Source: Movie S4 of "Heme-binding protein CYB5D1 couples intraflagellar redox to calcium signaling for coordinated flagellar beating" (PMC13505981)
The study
The authors use the two-flagellated green alga Chlamydomonas reinhardtii to ask how the axonemal protein CYB5D1, the redox state inside flagella and flagellar calcium relate to coordinated beating of the cis-flagellum (nearer the eyespot) and the trans-flagellum (farther from it).

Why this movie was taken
It is one of a set filming flagellar calcium in live cells held in 1% agarose, untreated or with redox agents or EGTA. Here all cells are in 40 mM TEMPOL, used as a reductant. Three panels, labelled in the frames: left, CC125 (wild type); middle, cyb5d1 (null mutant); right, D58G (cyb5d1 expressing CYB5D1 with a D58G point mutation). The calcium sensor MatryoshCaMP6s is anchored to the flagellar axoneme; its GCaMP6s part brightens when calcium rises. Green is presumably this signal; the paper does not explain the green in the cell body. Cis and trans are not labelled. Confocal/STED microscope; the printed clock runs 0 to 23.67 s, about 0.33 s per frame. Scale bars have no stated length.

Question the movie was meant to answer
Under TEMPOL, does calcium change over time in each of the two flagella, and how do the flagella and the three strains compare?

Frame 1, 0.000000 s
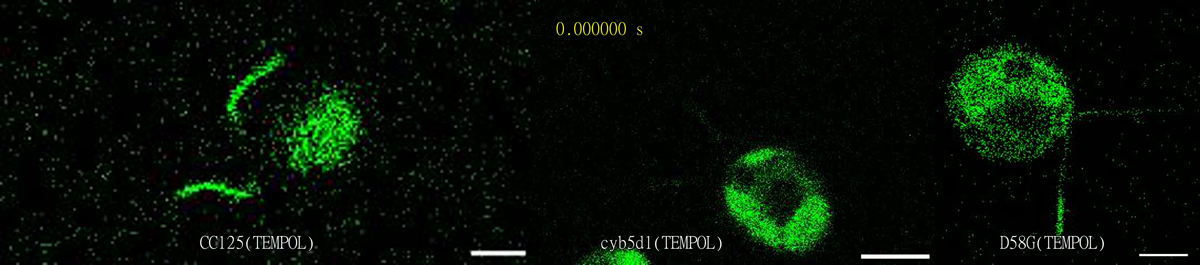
Each Chlamydomonas cell pulls itself along with two flagella, whose dynein motors bend the nine-plus-two microtubule axoneme. Calcium entering through flagellar membrane channels tunes those motors. In work on demembranated Chlamydomonas models, submicromolar calcium shifts the balance between the cis and trans axonemes, which helps the cell steer, while higher levels change the waveform. The MatryoshCaMP6s sensor sits on the axoneme, so it reports calcium where the motors work. The experiment asks whether, under the reductant TEMPOL, the two flagella carry separate calcium signals, and whether losing or mutating CYB5D1 alters them.

At the start, both wild-type flagella give strong sensor signal along most of their visible length, consistent with raised calcium in both. The cyb5d1 flagella are barely detectable. The D58G cell is uneven: one flagellum is a faint thread, while the other is bright in its outer part and dim nearer the cell, which suggests local calcium but could also reflect focus. Sensor amount and detector settings may differ between strains, so changes within a flagellum will say more than brightness across panels. The cell-body signal fills a cup around a dark pocket in both mutants, probably chloroplast autofluorescence, and should not be read as calcium.

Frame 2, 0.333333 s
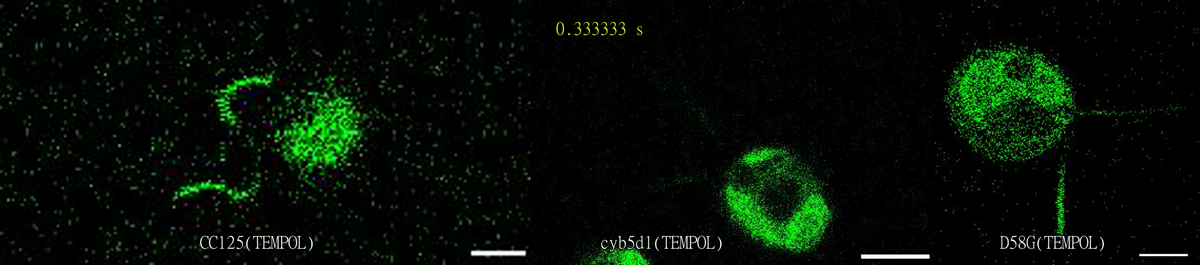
The wild-type cell is bending its flagella even though it is held in agarose. One has curled into a tighter hook, while the other now has an S-shaped bend where it turns toward the cell. Dynein-driven sliding of the doublets probably produces these bends. The comb-like edge of the hooked flagellum is a scan-line effect, shared by the edge of the cell body, and is not evidence of beating. Free Chlamydomonas beats at roughly 50 Hz, so frames a third of a second apart catch isolated postures and cannot show whether the two flagella are coordinated. Sensor signal stays high in both outer parts. The thinner, broken signal nearer the cell could come from motion or focus as easily as from less calcium.

In D58G, signal in the brighter flagellum now extends closer to the cell, while its partner stays faint. This weakens the idea of a calcium rise fixed in the outer part: calcium may have spread, or more of the flagellum may have come into focus. The cyb5d1 flagella remain barely detectable. Neither mutant shows a clear bend.

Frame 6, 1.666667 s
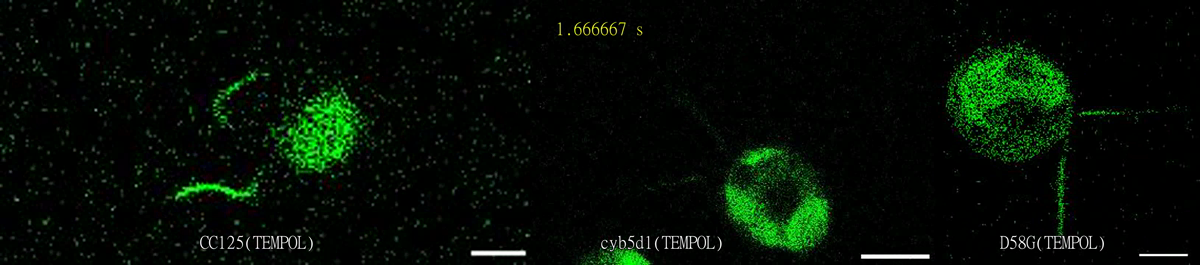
The two wild-type flagella fade together for the first second and then part company, as if each can control its own calcium. The hooked flagellum stays dim at 1.67 s, while its partner, which had fallen to about half its starting signal, brightens sharply and shows its bend toward the cell again. GCaMP6s releases calcium over roughly this time in other cells, so calcium could have fallen in both and then risen in one. Because shape changes too, movement through the focal plane remains a rival explanation.

Successive wild-type postures are similar, the hook merely opening. This weakens my earlier picture of random samples from a full beat: the agarose-held flagella are probably making small or slow bends.

In D58G, the formerly faint flagellum gains signal near the cell by 0.67 s and largely keeps it. Its partner, bright at the start, becomes brightest along its middle at 0.67 s and then dims, as does a small bright patch in the cell body beside the flagellar bases. A local calcium rise or better focus could explain the gain. The cyb5d1 flagella only flicker near background, so no calcium change can be claimed there.

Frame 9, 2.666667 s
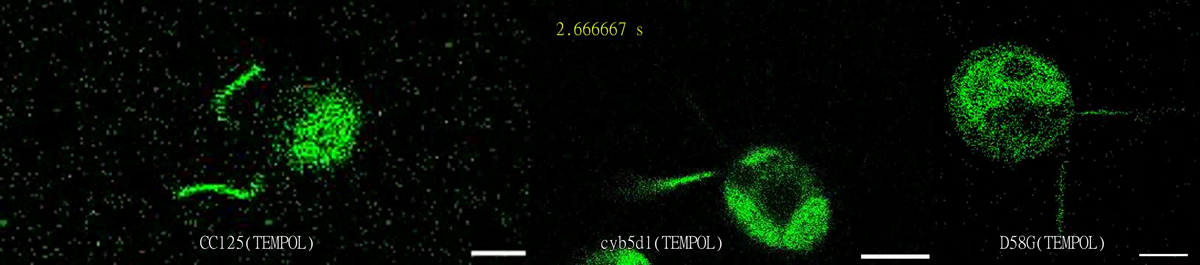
Calcium has probably surged in just one flagellum of the cyb5d1 cell, so losing CYB5D1 does not abolish flagellar calcium rises or the ability of one flagellum to signal alone. The sensor is still near background at 2.0 s, flares in the middle of that flagellum by 2.33 s, and reaches close to the cell by 2.67 s, while the partner stays dim. Channels probably opened away from the base, letting calcium spread inward. In other work, the voltage-gated channel CAV2 sits mainly in the outer flagellum. The flagellum was already faintly visible along nearly the same line, so refocusing alone is a weaker explanation, though its blurred outer part may be moving or tilted. The earlier dimness therefore reflected low calcium at least partly, not just missing sensor.

In D58G, the flagellum that was bright at the start fades steadily, consistent with falling calcium or focal drift. The wild-type hooked flagellum regains signal along its straighter arm while its partner stays bright, so its earlier decline was temporary.

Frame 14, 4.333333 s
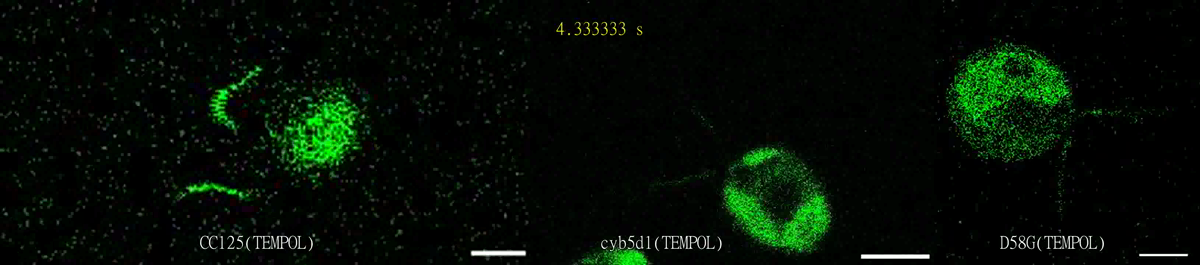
The cyb5d1 flagellum is probably clearing its calcium, completing a one-sided pulse. The sensor stays bright close to the cell at 3.0 s, then dims step by step to a faint thread by 4.33 s, while the partner remains faint. The rise took well under a second and the fall about 1.5 s, as expected if channels open briefly and calcium is then pumped out or diffuses into the cell body. Slow calcium release by GCaMP6s may stretch the fall, so true clearance could be faster. The flagellum holds nearly the same line as it fades, which favours a calcium pulse over refocusing.

In wild type, the hooked flagellum dims along its straighter arm, then curls again at 4.33 s as its bend brightens. That local gain coincides with bending, so it could be calcium or movement through focus. The partner loses nearly half its signal over the same interval while keeping its shape, so its calcium is probably falling as well. The D58G flagellum that was bright at the start fades further without recovering; its partner only flickers.

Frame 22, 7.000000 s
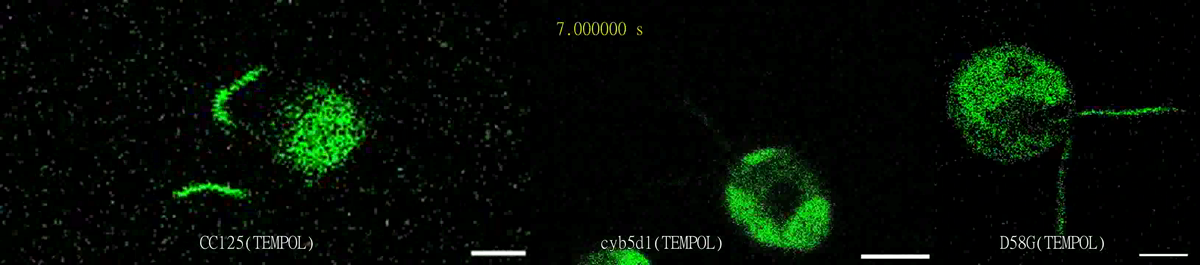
The D58G cell probably raises calcium in one flagellum and then the other, so the D58G mutation does not stop the two from signalling separately. The flagellum that was dimmest at 4.33 s brightens in its inner two-thirds by 5.33 s and along its outer part by 6.0 s. As it weakens at 7.0 s, its partner flares along all but its outer end within a single frame. Outward spread in the first would fit calcium entering nearer the base, unlike the earlier cyb5d1 pulse, while the partner's abrupt rise suggests channels opening along much of its length. Both keep their lines, but tilting into focus is not excluded. This recovery argues against bleaching or steady focal drift as the cause of the earlier fading.

The wild-type flagella also diverge. The hooked one brightens and curls while its partner dims until 6.0 s; by 6.67 s this reverses, and at 7.0 s both are bright. Calcium may be fluctuating independently, though bending complicates the hook. Both cyb5d1 flagella stay faint, with no second pulse.

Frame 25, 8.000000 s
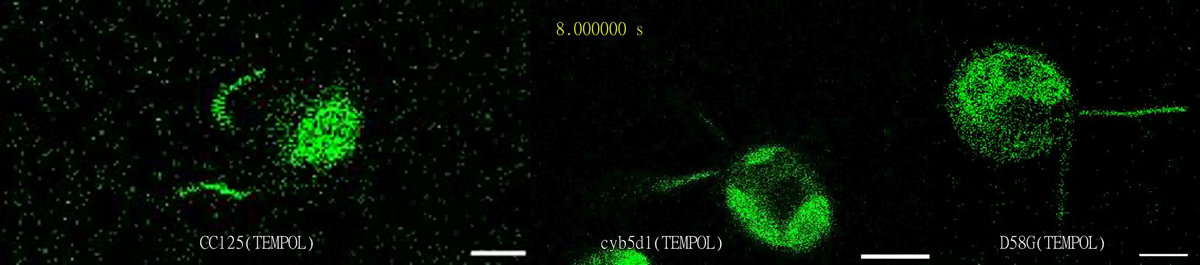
The cyb5d1 cell fires a second pulse of probable calcium in one flagellum, so without CYB5D1 this cell can still produce repeated, one-sided signals. Sensor signal jumps from near background at 7.0 s to a strong streak at 7.33 s, edges closer to the cell by 7.67 s, and is already dimmer by 8.0 s. This fast onset and early fall resemble the first pulse, and the slight inward extension again fits channels opening away from the base. The fanned, blurred outer part means movement into focus could contribute. The partner gains only a short, weak stretch near the cell by 8.0 s, too little to call a second signal.

In D58G, the flagellum that flared at 7.0 s stays bright, and its outer end keeps brightening until 7.67 s, about two frames after the rest, so calcium probably spread outward along it. Its partner fades and stays weak, so the switch between them lasted at least a second. Both wild-type flagella thin by 8.0 s. Their shared decline, by calcium or by focus, does not support the independent fluctuation suggested earlier.

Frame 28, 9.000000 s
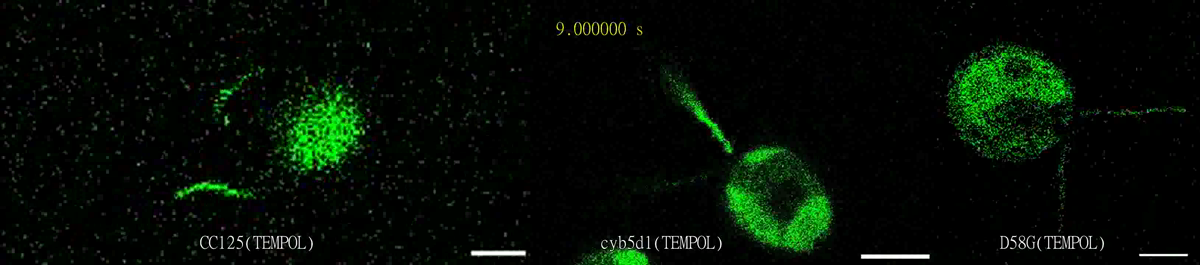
The cyb5d1 cell has probably now raised calcium in the partner of the flagellum that pulsed at 7.33 s, so without CYB5D1 both flagella can signal, each at its own time. The first flagellum dims to a faint thread by 8.67 s, repeating the fast rise and slower fall seen before. Its partner stays near background until then, and at 9.0 s it flares along most of its length, right up to the cell. Either channels opened along much of it, or calcium spread faster than one frame can show. The cell body keeps its appearance, which argues against whole-cell refocusing, although the fanned outer part suggests this flagellum is also moving.

The D58G flagellum that flared at 7.0 s fades gradually while its partner stays faint, so that signal is probably ending. In wild type, the hooked flagellum thins further as its partner brightens, so the shared decline at 8.0 s was brief and separate fluctuation is again plausible.

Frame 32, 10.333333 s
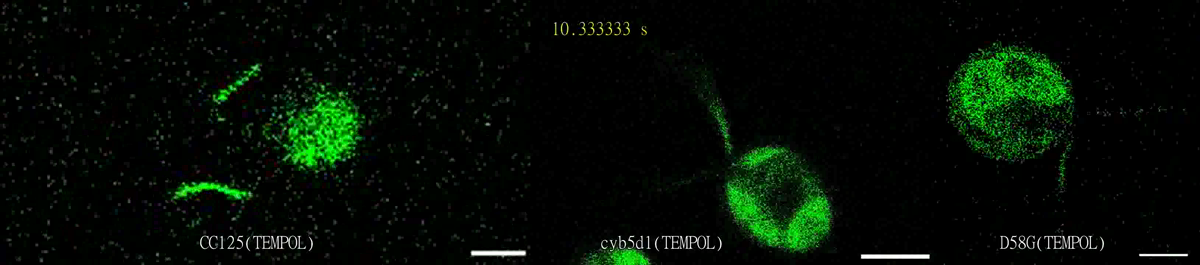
The cyb5d1 flagellum bends as its probable calcium pulse subsides, so its motors still work without CYB5D1. It is nearly straight at the 9.0 s flare, curves sharply along its middle by 9.33 s, and by 9.67 s has settled at a new angle to the cell. The calcium rise may have altered dynein activity and caused the bend, but one sequence cannot show cause, and the movement itself could alter brightness. The segment beside the cell, which moves least, also dims gradually through 10.33 s, favouring calcium clearance at about the pace of the earlier pulses. Its partner stays near background.

In D58G, the flagellum that flared at 7.0 s falls almost to background by 10.0 s, while the other gains a modest signal near the cell from 9.33 s and keeps it. Calcium dominance has probably switched again, though weakly. In wild type, the hooked flagellum flickers between straighter and curled shapes and stays weak, with its curled arm almost dark at 10.33 s. Its partner dips at 9.67 s and then doubles its signal by 10.33 s while keeping its shape, so calcium has probably risen there alone.

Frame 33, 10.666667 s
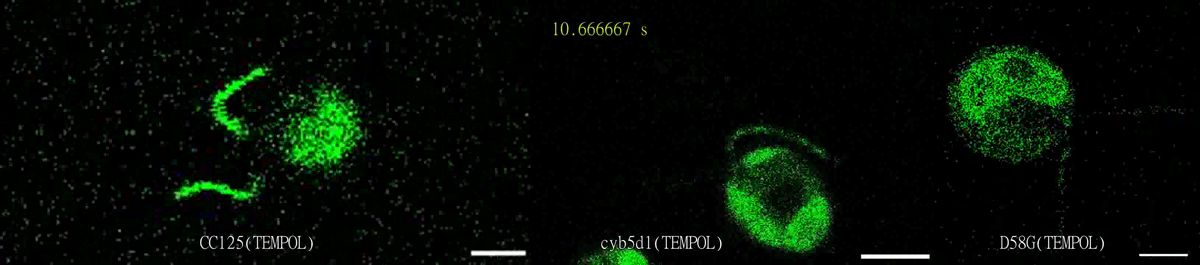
The cyb5d1 flagellum makes its largest movement yet, so without CYB5D1 it can still generate a strong bend. Having pointed away from the cell at 10.33 s, it now arches back along the cell's flank as a thin, continuous curve. Dynein sliding probably drives this sweep, and the unchanged cell body argues against rotation of the whole cell. The bend comes after most of the bright signal has faded, so high calcium does not seem to be needed at that moment, though an after-effect of the pulse is possible. The previously fanned outer part now looks sharper, so its signal cannot be compared simply with the last frame. The partner stays near background.

The wild-type hooked flagellum probably raises calcium along its whole length, about a frame after its partner became bright. Its sensor signal more than doubles in a single frame, in the straighter arm, which keeps its line, as well as in the curled arm, which was almost dark. Curling into focus could add to the second gain but hardly to the first. In D58G, the modest signal near the cell weakens and the other flagellum remains near background, so the weak rise noted at 10.33 s is already ending.

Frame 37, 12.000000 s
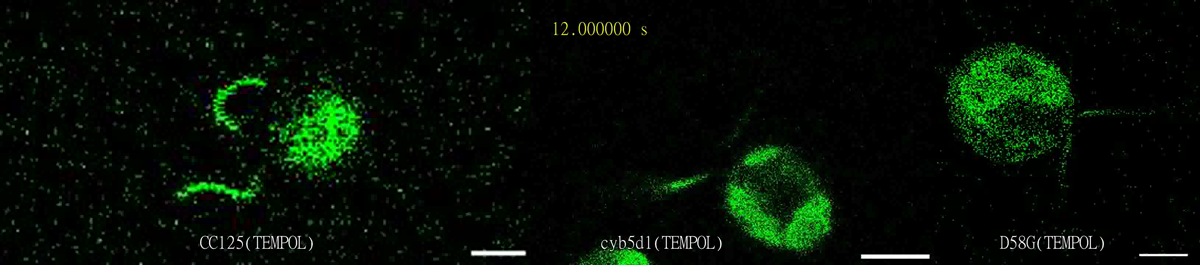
The cyb5d1 cell is probably starting another one-sided calcium pulse, in the flagellum that fired at 7.33 s, so its two flagella have now signalled in turn. The sensor there is barely detectable until 11.33 s, forms a weak streak out along the flagellum at 11.67 s, then brightens closer to the cell by 12.0 s. This again fits entry away from the base, although the blurred outer part leaves movement into focus possible. The partner holds its arch for about two-thirds of a second, fading, then swings back to point outward by 12.0 s, so that bend was reversible and slow compared with a free beat.

In D58G, the flagellum projecting straight from the cell gains signal near its base at 11.33 s, and the signal lengthens outward by 12.0 s, suggesting a modest calcium rise spreading from the base; its partner stays weak. The wild-type hook rounds progressively, supporting slow bending, while both flagella keep substantial signal and thin slightly at the end.

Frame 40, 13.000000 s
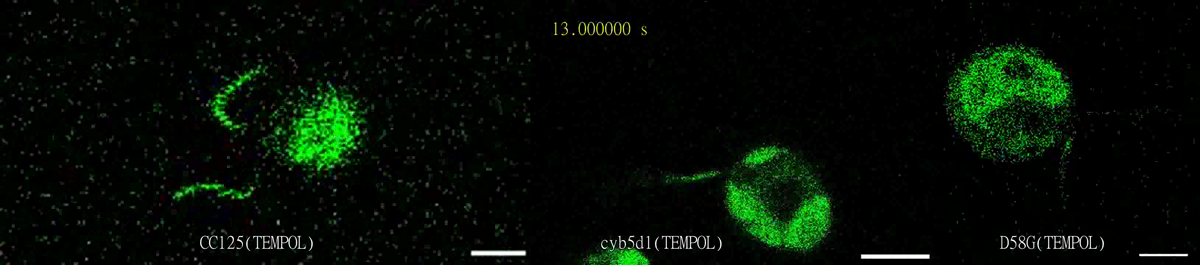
The cyb5d1 cell carries its latest probable calcium pulse toward the base of the flagellum and then begins to clear it. Sensor signal reaches almost to the cell by 12.33 s while the middle is still bright. The outer part then fades, leaving a thin, dimmer line beside the cell by 13.0 s. This again fits calcium entering away from the base and spreading inward before pumps or diffusion into the cell body remove it, though the thinning outer blur may also reflect motion or tilt. The partner drops to background, so the pulse stays one-sided.

In D58G, the straight flagellum loses its signal by 12.67 s, making its modest rise a brief one. Its partner gains a short, weak stretch near the cell, too small to claim another switch.

The wild-type hook opens as its curled arm straightens, again a slow bend. Both wild-type flagella thin together, but neither nears background; their shared fading could be falling calcium or a focus change, and does not show separate signalling here.

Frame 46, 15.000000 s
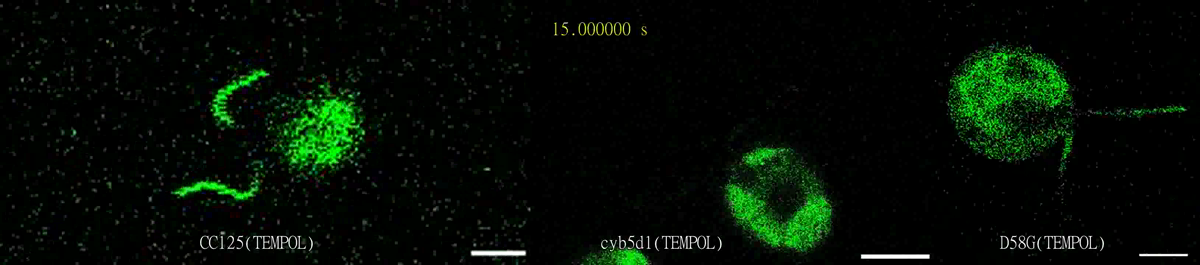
The wild-type cell probably raises calcium in both flagella nearly together. Sensor signal thins in both, with the hook faintest at 14.33 s, then both brighten by 14.67 s and are strong at 15.0 s. The hook ends in much the shape it had at 13.0 s, which favours a calcium rise over bending, though a small focus shift could brighten both. Synchronous rises here and separate ones earlier suggest loosely linked rather than fully independent flagella.

In D58G, the straight flagellum gains a short, modest signal near the cell at 14.33 s. Its main rise comes a frame later along its middle and outer parts and is strongest toward the tip at 15.0 s, while the stretch beside the cell stays weak. Calcium probably enters there directly rather than spreading from the base, unlike the brief basal rise at 11.33 s. Its partner regains signal beside the cell over the same second, so the alternating dominance I suggested earlier is not a rule.

The cyb5d1 flagellum finishes clearing its pulse by about 14.0 s, and both flagella then stay near background.

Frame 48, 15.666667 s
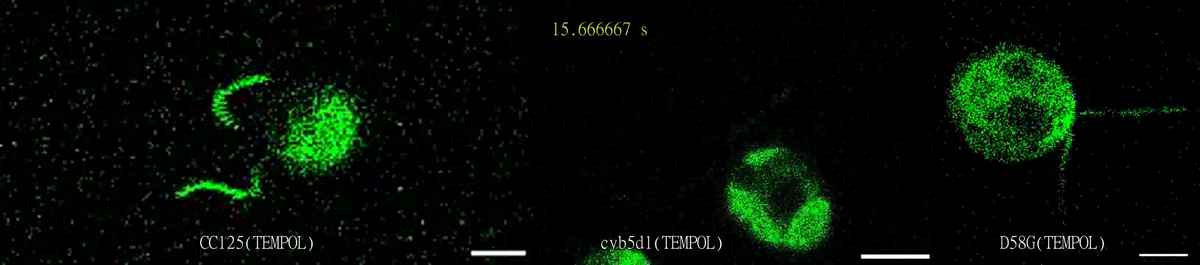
The D58G cell probably raises calcium in its cell body, right where the flagella emerge. A patch beside the flagellar bases almost triples in brightness by 15.33 s, reaches about four times its former level by 15.67 s, and extends along the adjoining cell edge, partly closing the dark pocket's opening. Axonemal sensor waiting near the bases for transport into the flagella could report such a rise, and calcium from the flagella or from the surrounding membrane could supply it. In other work, osmotically stressed Chlamydomonas starts cytosolic calcium waves at this same apical end (PMC5111745). A chloroplast lobe moving into focus is a real alternative, but the main chloroplast signal hardly changes, which weakens my early advice never to read cell-body signal as calcium.

The straight D58G flagellum loses its outer peak as the stretch beside the cell brightens, leaving a thin, more even signal. This fits calcium moving inward, although calcium in the cell body could also fill the base. Its partner keeps its short signal beside the cell.

Both wild-type flagella stay bright with little change in shape, and the cyb5d1 flagella stay near background.

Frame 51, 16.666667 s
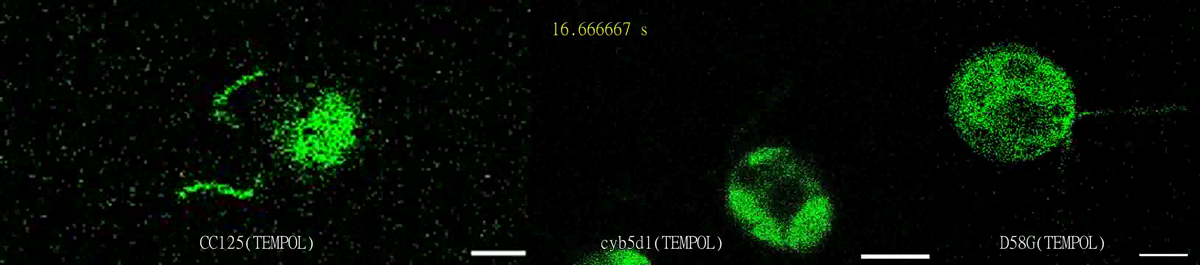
The wild-type flagella are probably losing calcium together, about a second after their shared rise, with the hooked one leading. The sensor thins in the hook from 16.0 s as its bend opens, and its curled arm is broken and weak by 16.67 s. The partner keeps its shape and stays bright until 16.33 s, then thins. That lag fits the loosely linked signalling suggested at 15.0 s. Opening of the hook could carry its curled arm out of focus, but the near-still partner's dimming is harder to explain by bending.

In D58G, the probable calcium rise at the flagellar bases spreads through the cell body. The patch dims only by about a third from its peak, while signal extends in both directions along the cell edge and into the margin of the dark pocket. A source that spreads as it slowly fades is what calcium diffusing through the cytosol would give. The small change in the pocket's outline allows some focus shift, but the main chloroplast keeps its brightness. The straight flagellum dims in its outer part yet stays bright beside the cell, next to the raised cell-body signal, while its partner falls toward background. The cyb5d1 flagella show only single-frame flicker.

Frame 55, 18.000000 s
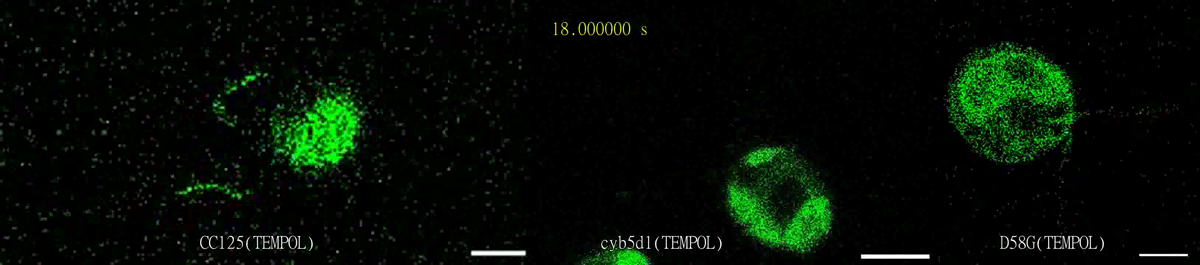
The wild-type cell probably continues to lower calcium in both flagella, extending the shared fall that began after 16.0 s. The partner flagellum keeps its shallow arch while its sensor signal thins step by step into a broken line by 18.0 s. The hook straightens slightly at 17.33 s, then returns to nearly its 16.67 s posture but is dimmer there, so bending alone does not explain the loss. Pumping or diffusion into the cell body could clear calcium this way; bleaching or a small focus drift could add to it, although earlier recoveries argue against bleaching as the main cause. Both flagella now fade together, so the hook's earlier lead was short.

In D58G, the cell-body rise at the flagellar bases keeps subsiding and is still above its earlier level at 18.0 s, after nearly three seconds, so the cell body clears calcium more slowly than a flagellum does. The straight flagellum loses its last bright stretch beside the cell over the same time and becomes a sparse thread; its partner shows only a weak flicker near the cell. The cyb5d1 flagella remain near background, so its quiet period since about 14 s continues, showing that its pulses are intermittent rather than regular.

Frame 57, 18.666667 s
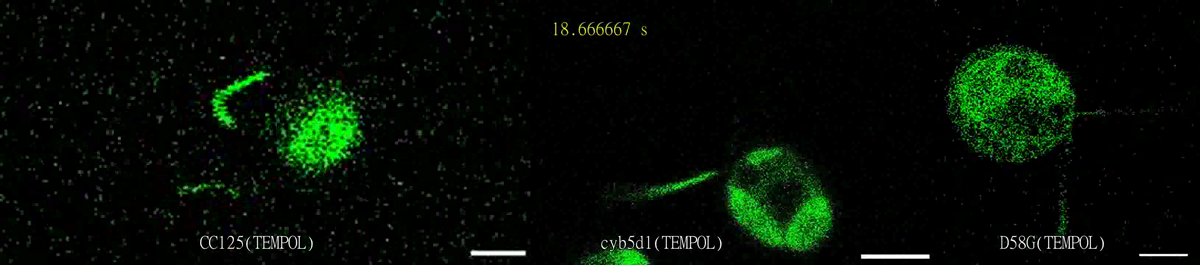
The cyb5d1 cell probably fires another one-sided calcium pulse after about four quiet seconds. One flagellum is near background at 18.0 s, then lights up most strongly at its outer end at 18.33 s, tapering toward the cell. By 18.67 s the stretch beside the cell is brightest. This is the clearest support so far for calcium entering far out and spreading inward, and diffusion could plausibly cover a flagellum that fast. The outer end, however, dims faster than GCaMP6s usually releases calcium, so its fanned, blurred look probably reflects movement or tilt as well.

The wild-type hook also flares, first along its straighter arm and bend, then into the curled arm, while its partner stays thin. Its posture barely changes from 18.0 s, which favours a calcium rise over bending and argues against bleaching. The shared fall has therefore ended with separate signalling.

In D58G, the partner flagellum gains a small signal away from the cell, and the straight one a short signal beside it; both are modest.

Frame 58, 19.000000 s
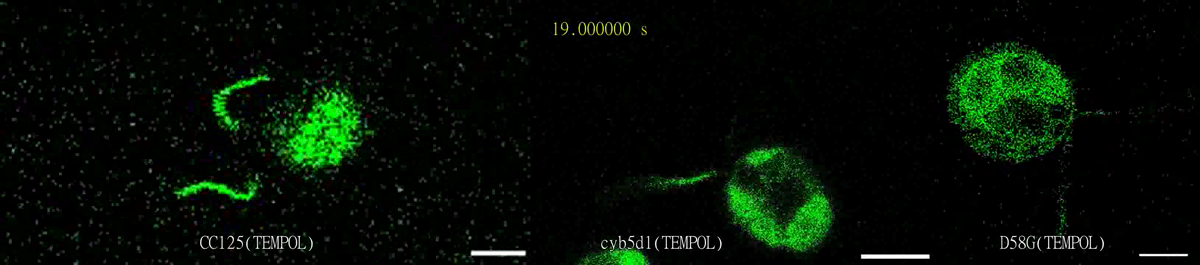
The wild-type cell probably raises calcium in the second flagellum about two-thirds of a second after the hooked one, which again suggests loosely linked signalling. The partner is still a thin, broken line at 18.67 s, then its sensor brightens along the whole visible length by 19.0 s, two frames after the hook flared. Most of it keeps the same arched path, which favours calcium over refocusing, and the rise within one frame suggests channels opening along much of the flagellum, or spread too fast to resolve. Its bend toward the cell reappears, as at 1.67 s; calcium might promote that bend, or the sensor might simply make it visible again. The hook stays bright and nearly unchanged in shape, slightly thinner along its straighter arm. My claim of separate signalling at 18.67 s was therefore premature. The order is not fixed: before 10.67 s the partner brightened first.

The cyb5d1 flagellum thins and dims, especially in its outer part, so its pulse is probably already clearing, while its partner stays near background. The D58G partner flagellum keeps a modest signal in its outer part, and the straight one a short stretch beside the cell.

